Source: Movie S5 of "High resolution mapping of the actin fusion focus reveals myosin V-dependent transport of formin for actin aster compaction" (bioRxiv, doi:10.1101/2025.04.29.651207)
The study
The authors map proteins at the site where mating Schizosaccharomyces pombe cells fuse, and study how the formin Fus1 (an actin filament assembler normally made only in mating) and the type V myosin Myo52 (a motor that moves on actin) relate to each other.

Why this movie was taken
It gives further examples, in vegetative (non-mating) cells, of a Fus1 chimera whose disordered region is replaced by an aggregation-prone FUS sequence (Fus1ΔIDR-FUS LC-27R), used to study Fus1 outside mating. No drug or depletion is mentioned. The chimera is tagged with sfGFP and Myo52 with mScarlet-I. Six examples are side by side, one per column. Rows, inferred from the colours: top, merge; middle, green (Fus1 chimera); bottom, magenta (Myo52). Frames are 600 ms apart, with no printed clock; playback is sped up 7.2-fold. Shorter sequences stop on their last frame, so a frozen column late in the movie is not biological. Scale bar 2 µm.

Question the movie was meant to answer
How do the Fus1 chimera and Myo52 signals behave over time, and how do their positions compare?

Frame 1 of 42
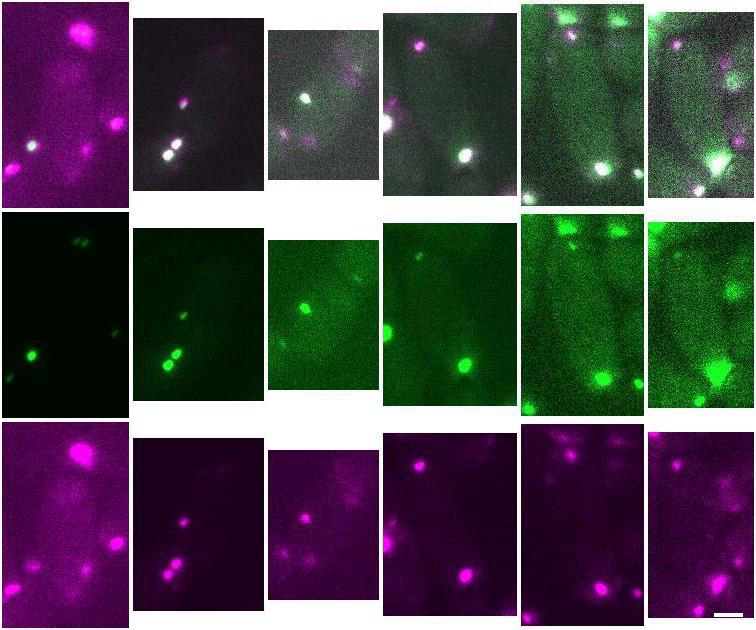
Each panel shows vegetative fission yeast cells making a formin they normally reserve for mating. In mating cells, Fus1 assembles actin filaments and holds their growing barbed ends. Myo52 walks toward barbed ends carrying secretory vesicles, so clustered Fus1 gathers an actin aster that concentrates the release of wall-digesting enzymes where the partners meet. Fus1's disordered region helps it cluster; here the aggregation-prone FUS sequence takes over that role. Away from mating signals and a partner cell, the movie can ask whether clustered formin is enough to gather the motor, and whether the two then stay and move together.

At the start, the chimera is already condensed into a few compact foci per field over a weak diffuse cytoplasmic pool, and Myo52 is concentrated at most of them. This fits motors collecting at barbed ends held by Fus1, although actin is not labelled and direct binding is also possible. The two proteins are not in fixed proportion: in the first example the brightest Fus1 focus carries little Myo52, while the largest Myo52 cluster contains only two faint Fus1 dots. Some weak Myo52 spots have little detectable Fus1, perhaps because native formins also supply tracks. A single frame cannot show whether paired foci travel together.

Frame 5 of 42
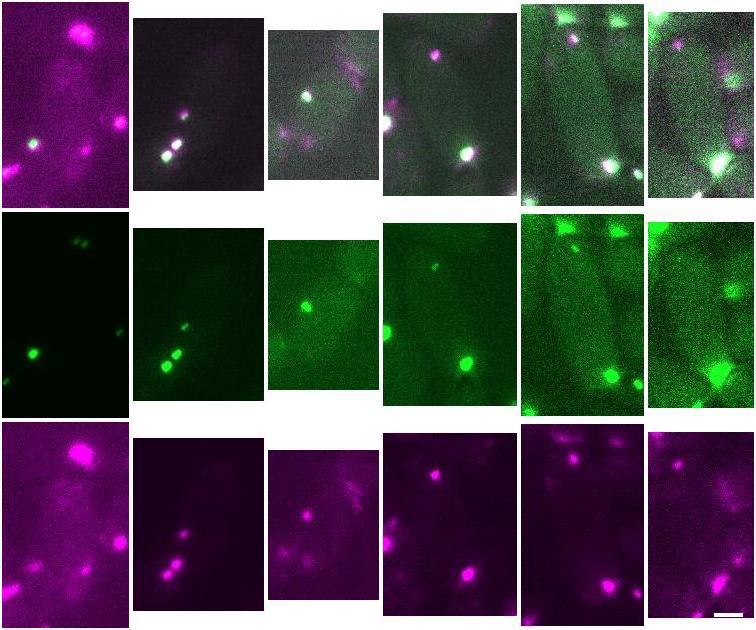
Fus1 and Myo52 now prove to be travelling together, which answers the question the single frame left open. In the fourth example, a small Fus1 focus with abundant Myo52 advances about 1.3 µm in 2.4 s, keeping its partner signal throughout. In the second, a small paired focus moves about 0.8 µm toward the two larger ones. These speeds, roughly 0.3–0.5 µm/s, and the sustained direction suggest active transport. Whole-cell drift is unlikely, because other foci in the same fields barely shift.

Myo52 is probably pulling the formin cluster along actin cables, although the pace is well below the roughly 1.2 µm/s reported for vesicle components carried by Myo52 (PMC3386988). A sticky, filament-assembling cluster may be a heavier load; pushing by formin-assembled actin, or flow of the cable itself, could also contribute. Size alone does not fix a cluster in place: the large focus in the fifth example also shifts about 0.6 µm, again with both proteins. Fus1 lies slightly ahead of Myo52 in the second example's mover, though sequential channel capture could produce such an offset.

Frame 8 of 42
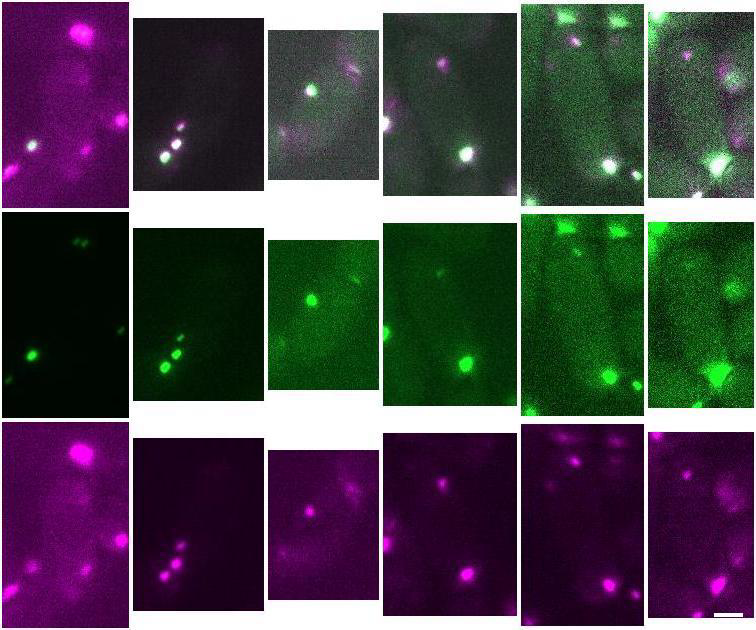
Several small clusters keep gliding, and the Myo52-to-Fus1 balance differs widely among them. The movers in the second, fourth and sixth examples each cover roughly 0.6–0.9 µm in 1.8 s, near 0.3–0.5 µm/s, with consistent direction, supporting transport along actin tracks. The sixth's mover, still until about now, sets off from near one cell end as a clear Myo52 spot; its Fus1 is faint but keeps to the same path, so little visible chimera is enough to mark a travelling cluster. In the fifth, a small paired cluster near the cell end creeps inward at only 0.1–0.2 µm/s. Fus1 dims in the fourth's mover; drifting out of focus is likelier than rapid disassembly.

Fus1 leads Myo52 by about 0.2 µm throughout the second example's run. It seems to lag in the fourth, but there the offset varies from frame to frame by nearly as much, so no fixed arrangement of motor and formin can be read from it.

In the third example, a nearly still focus begins moving, with both proteins shifting about 0.3–0.6 µm, probably as the cluster engages a track. Nearby, elongated Fus1 appears beside streaky Myo52, perhaps a cluster entering focus. Most large foci stay nearly in place.

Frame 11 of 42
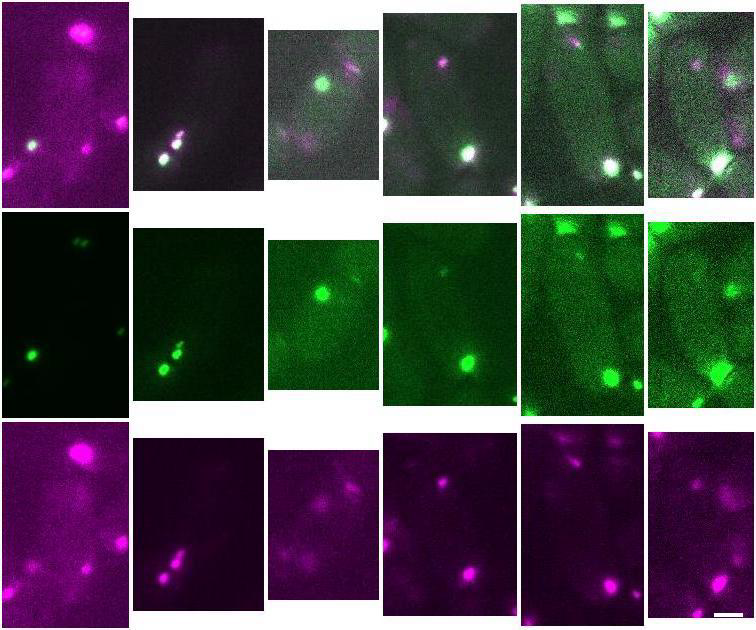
The small clusters now behave differently from one another, as expected if each rides its own track. In the third example, the newly mobile focus travels steadily for about 0.9 µm in 1.8 s, near 0.5 µm/s, supporting transport rather than a brief jiggle. Its Myo52 remains with it but turns dim and diffuse while Fus1 broadens and stays bright; tilting out of the focal plane probably explains both, though partial motor loss is possible.

In the second example, the mover slows to roughly 0.3 µm/s and comes up against the nearest large focus, both proteins still distinguishable from it, so this is close contact at most, not fusion.

The fourth example's mover has nearly stopped, perhaps at the end of its track, and its faint Fus1 now overlies Myo52. In the sixth, the cluster continues at about 0.5 µm/s across the cell. Its Fus1 is close to the noise in any one frame but stays above background at the motor's position over this stretch, so this is co-transport with little chimera rather than motor moving alone.

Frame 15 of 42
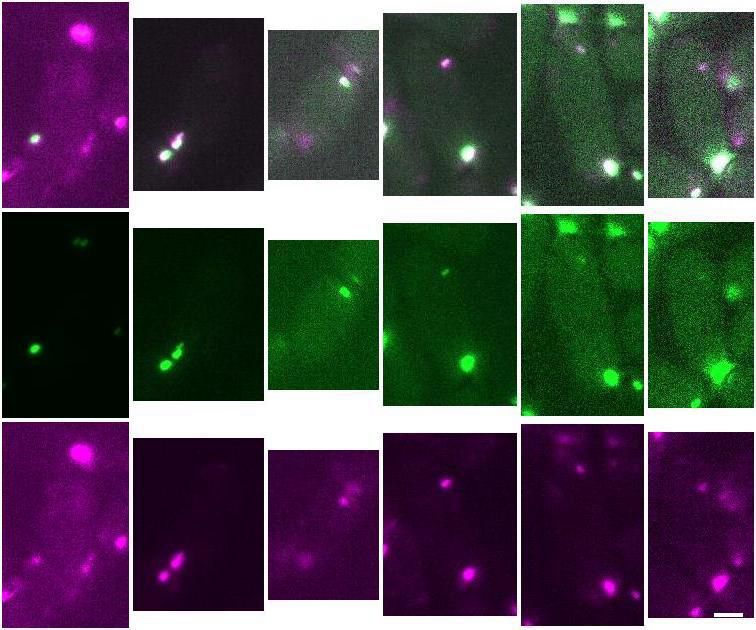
The third example's cluster now shows a sustained run with its motor: it covers about 1.6 µm in 2.4 s, averaging 0.6–0.7 µm/s, and approaches the elongated Fus1 with streaky Myo52 at the cell's end. Its Fus1 tightens and Myo52 sharpens to a compact spot on it, supporting the focal-plane explanation over motor loss. Likewise, Fus1 brightens on the nearly stalled mover of the fourth example, so that chimera had probably not disassembled.

In the first example, the brightest Fus1 focus, still until now, shifts about 0.5 µm, mostly in the last 1.2 s. Its modest Myo52 goes with it, so abundant motor is evidently not required for movement, though what pulls it is unknown.

In the second, the outer large focus shifts about 0.2 µm toward its neighbour. The arriving cluster, a separate Fus1 spot until about 1.2 s ago, now forms one elongated body with that neighbour, and their Myo52 blends too. This fits coalescence of sticky formin condensates, but overlap below the resolution limit would look the same. The sixth example's cluster slows to about 0.2 µm/s with faint Fus1 still on its Myo52, and the fifth's small pair quickens slightly to about the same pace.

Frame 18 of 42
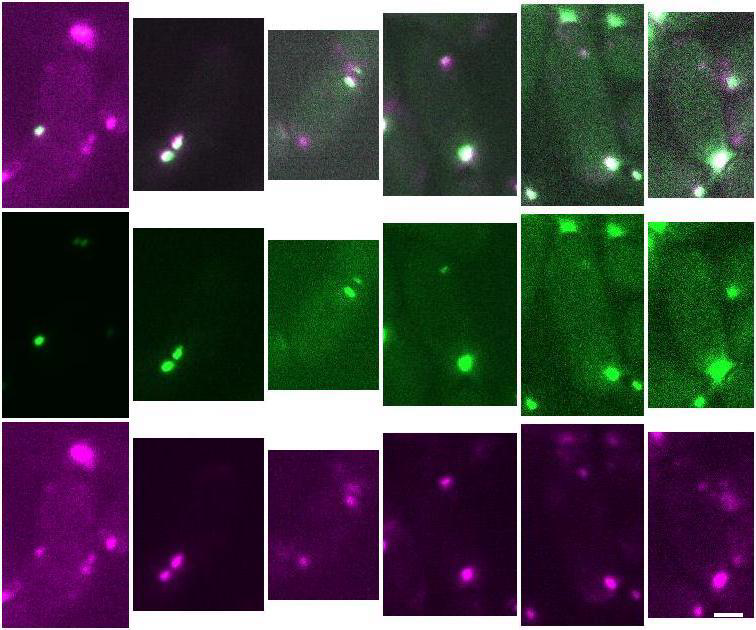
Several clusters are still being carried, while one reaches a cell end that it cannot pass. The third example's cluster slows to about 0.2–0.3 µm/s and settles opposite the other Fus1 focus. The diffuse cytoplasmic signal dips between them and resumes beyond, so the second focus probably belongs to the adjoining cell; the cluster seems to have run to its own cell's end rather than to have met a partner that it could merge with. In the second example, the joined Fus1 body remains elongated.

In the first example, the bright Fus1 focus continues for about 0.6 µm with its modest Myo52, making a brief jiggle unlikely. Beside that cell, a Myo52-rich cluster with weak, fading Fus1 moves about 0.6 µm, near 0.3–0.5 µm/s. Similar speeds despite opposite protein balances suggest that neither abundance alone sets the pace. The fifth's small pair keeps creeping along its cell at just under 0.2 µm/s.

In the sixth, the small cluster has almost stopped. A larger Fus1 focus across the cell boundary becomes compact, and Myo52 sharpens within about 0.2 µm of it, probably because both have come into focus rather than newly assembled.

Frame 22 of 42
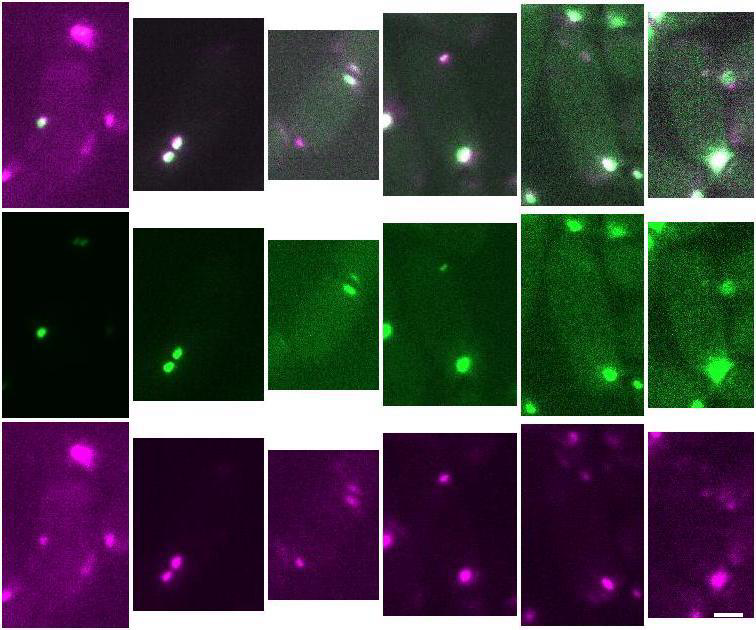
Most pairs have slowed, and foci facing each other stay separate. In the second example, the arriving material has settled into a rounder Fus1 body, which supports coalescence but does not prove it. Its two large Fus1 bodies sit end to end without merging, each with its Myo52. Faint cytoplasm extends beyond the outer one, so it may lie in an adjoining cell; otherwise slow relaxation or separate actin tethers could keep them apart. The third example's two foci now each show their own Myo52 spot, as expected for clusters on either side of a cell boundary. Elsewhere in its cell a sharp Myo52 spot has come into view with at most a trace of Fus1, so the motor also gathers with little chimera.

In the first example, the bright Fus1 focus continues at about 0.2 µm/s, with Myo52 now briefly on its leading side. That would suit a pulling motor, but the offset is near the limit of what sequential capture allows. The nearby Myo52-rich cluster almost stops.

In the sixth, the small cluster moves on by about 0.5 µm with both proteins. The Fus1 focus across the boundary shifts about 0.5 µm, leaving one Myo52 patch roughly 0.7 µm behind and ending about 0.2 µm from another; it also broadens and dims, so focal drift may contribute.

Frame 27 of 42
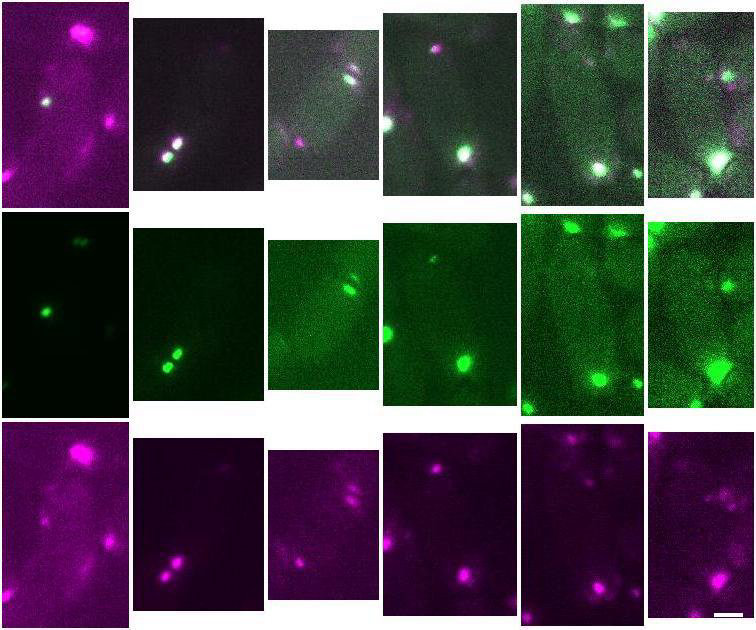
The brightest Fus1 focus in the first example is picked up again and accelerates. It covers about 1.5 µm in 3 s, rising from roughly 0.2 to about 0.6 µm/s by the end. Its modest Myo52 stays with it but dims and no longer leads clearly, so the offset seen earlier gives little support for pulling from the front. Renewed motor engagement is one explanation; actin flow is another.

The fourth example's small cluster also moves again, by about 0.9 µm with both proteins, but back the way it came. Its near-stop was therefore a turning point: probably it has switched to a cable of opposite polarity, or moving actin is carrying it back. In the fifth, the large Fus1 focus likewise retraces its earlier shift, moving 0.7–0.8 µm, mostly in the last 1.2 s, with abundant Myo52, so large clusters remain transportable. The small pair in that cell creeps on by nearly 0.5 µm with faint Fus1.

The second example's two large bodies stay side by side without merging. The third example shows no detectable change and has probably reached its last frame, so the stillness of its two foci is no longer evidence for anything.

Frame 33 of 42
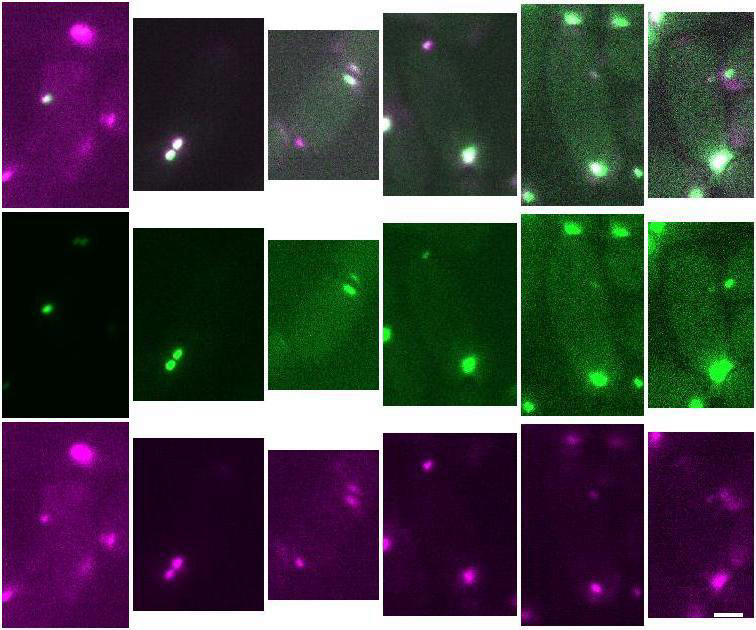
Transport continues in fits and starts: movers pause while other clusters set off. In the first example, the bright Fus1 focus drops from its burst of about 0.6 µm/s to almost no net movement, with modest Myo52 still attached. The fifth's large pair also stalls, so keeping its motor does not keep a cluster moving; perhaps the track ends or opposing pulls balance.

In the same example, the small pair that has been creeping along the cell speeds up, covering about 0.9 µm, mostly in the last 1.8 s, and its faint Fus1 stays with Myo52. It is heading away from its starting cell end, toward the large focus; filaments whose barbed ends are held by that focus could draw the motor there, or flowing cables could carry the cluster inward, as native formin dots are thought to ride cables away from cell tips (PMC2605553).

The fourth's small mover continues back at about 0.2 µm/s with both proteins, and the large focus in that cell shifts about 0.3 µm, also with both. In the second, one large body shifts roughly 0.2–0.3 µm toward its neighbour with its Myo52. The motor signals now nearly bridge while the Fus1 bodies stay distinct; if the bodies lie in adjoining cells, this may only be blur. In the sixth, the small cluster nearly rests, its faint Fus1 and Myo52 together, while the neighbouring cell's Fus1 stays flanked by Myo52.

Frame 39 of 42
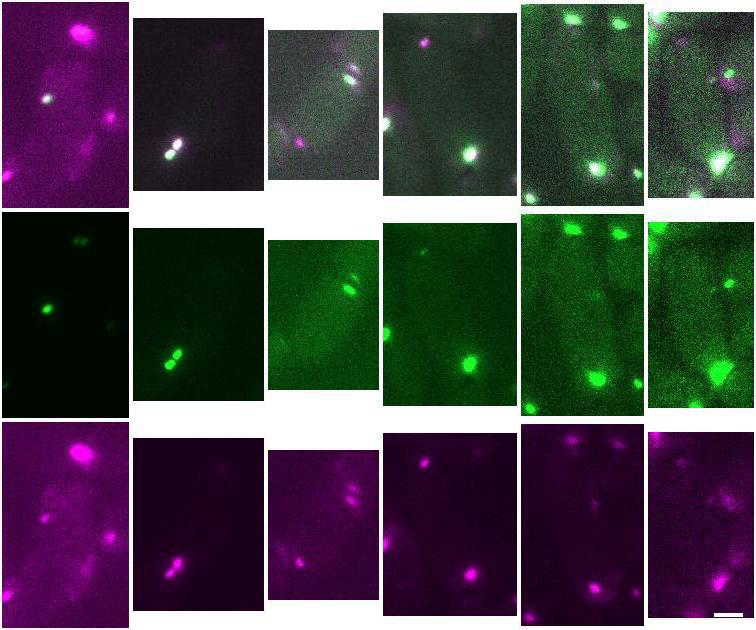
One small motor-rich cluster is still being carried while the larger ones hold their places. In the fifth example, the small pair moves a further 0.7–0.8 µm along the cell toward the large paired focus, all in the first 1.8 s (about 0.4 µm/s), its fastest stretch. Myo52 and faint Fus1 reach the new position together, so the match was not a chance overlap. Both are weak on the way, probably because the cluster is leaving focus. The run has now carried it nearly 4 µm from where it began, always in the same direction, which random jiggling would not produce. The fourth example's mover creeps on by about 0.2–0.3 µm with both proteins, slower than before and now within about 0.5 µm of its starting point, perhaps under weak or opposed pulls.

The first example's bright Fus1 focus keeps its modest Myo52 but stays put, and the second's two bodies remain side by side without merging. In the sixth, faint Fus1 still marks the small Myo52 cluster at rest. The first, fifth and sixth show no detectable change in the last 1.8 s and have probably reached their final frames, so their late stillness is not evidence of stalling.

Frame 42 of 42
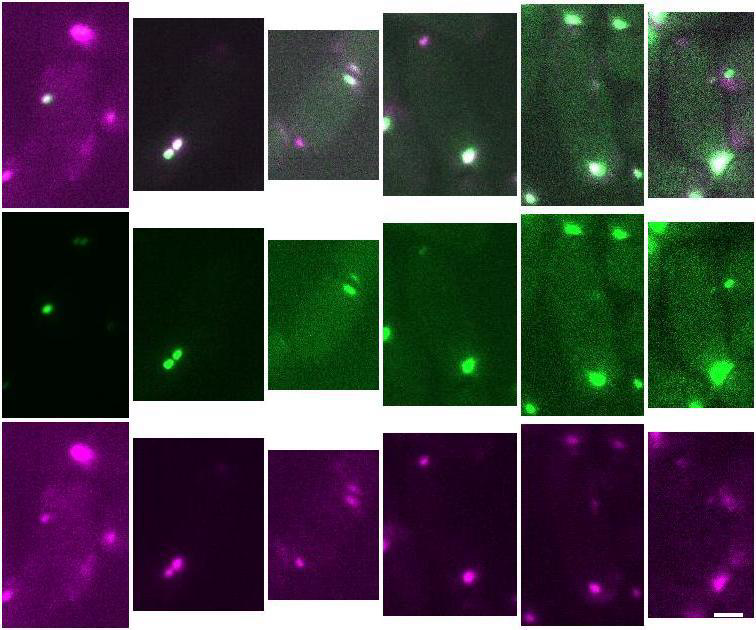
Little transport remains to be seen, but the formin and motor still shift together where cells are live. In the fourth example, the large focus, which had already wandered a few tenths of a micrometre, moves about 0.2 µm with Fus1 and Myo52 together. Such a small step could be a weak actin pull or constrained jiggling. The small cluster there barely advances (about 0.1 µm) and keeps its Myo52 while its Fus1 dims, probably by leaving focus. The second example's Fus1 bodies stay distinct, perhaps edging apart by 0.1 µm, with motor signal still bridging them, and then stop changing, so this sequence has probably ended too.

The other four examples show no detectable change and had already ended. Across the movie, each example contains a cluster in which Fus1 and Myo52 travel together over 2 µm or more, in bursts and pauses, even where the chimera is faint. This supports clustered Fus1 as sufficient to associate with the motor outside mating, though without labelled actin or a perturbation the driving force stays unproven.

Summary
In these vegetative fission yeast cells, the Fus1 chimera forms compact clusters that usually carry Myo52, and in every example one such cluster travels 2 µm or more. Known biology suggests why: Fus1 holds barbed ends of actin filaments, toward which Myo52 walks; for full-length Fus1 in vegetative cells, depolymerizing actin displaces Myo52 but leaves the focus (PMC9671092). The fourth example's small pair moves out about 2 µm by 8 s and returns between about 13 and 20 s. The second's runs 2 µm and joins a large body by about 8 s. The sixth's, with faint Fus1, covers about 3.4 µm, fastest at 2–6 s. The third's runs 3.3 µm, reaching 0.7 µm/s, and stops at its cell's end near 10 s. The first's travels 3.4 µm in bursts between about 7 and 19 s. The fifth's creeps nearly 4 µm along its cell until about 21 s. Five sequences end before the file does, so late stillness means little.

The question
Most chimera clusters overlap Myo52 and move with it, so the movie clearly shows association and directed co-movement: frames 1–9 for the second, 1–5 and 22–33 for the fourth, 5–22 for the sixth, 8–18 for the third, 13–27 for the first and 1–36 for the fifth. Offsets between paired signals are about 0.2 µm or less and inconsistent in direction; sequential channel capture could explain them. Association is not universal: Myo52 spots in the first and third examples have little or no detectable Fus1, and one Fus1 focus beside the sixth example's cell is flanked by Myo52 rather than centred on it. Focus and detection limits complicate these exceptions. How the proteins bind and what drives movement are not answered here, although a companion recording with labelled actin shows a chimera dot following a cable.

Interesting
1. Clusters can reverse. The fourth example's small pair returns to within 0.5 µm of its start, and the fifth's large pair also moves back. The reversals are clear; their cause is not. Clusters may switch between oppositely oriented cables, or actin flow may carry them. Label actin, and compare Myo52 deletion or motor-dead cells with brief latrunculin treatment.

2. Transport is slow for this motor: runs average roughly 0.2–0.7 µm/s, against about 1.2 µm/s for vesicle components carried by Myo52 (PMC3386988), and the fifth and sixth examples' pairs leave a cell end. Drag from actin-bound formin, opposed motors or inward cable flow could explain it. Confidence is moderate, since motion in depth is not seen. Test by tracking chimera and cable marks together, with and without Myo52.

3. Motor content does not obviously set movement: in the first example, a Fus1-rich focus with modest Myo52 and a Myo52-rich cluster move at similar speeds. A few engaged motors may suffice. Confidence is low, given few tracks and focal drift. Large bodies that sit side by side without fusing, as in the second and third examples, say little about condensate stickiness, because a cell boundary probably separates them in the third and perhaps the second.

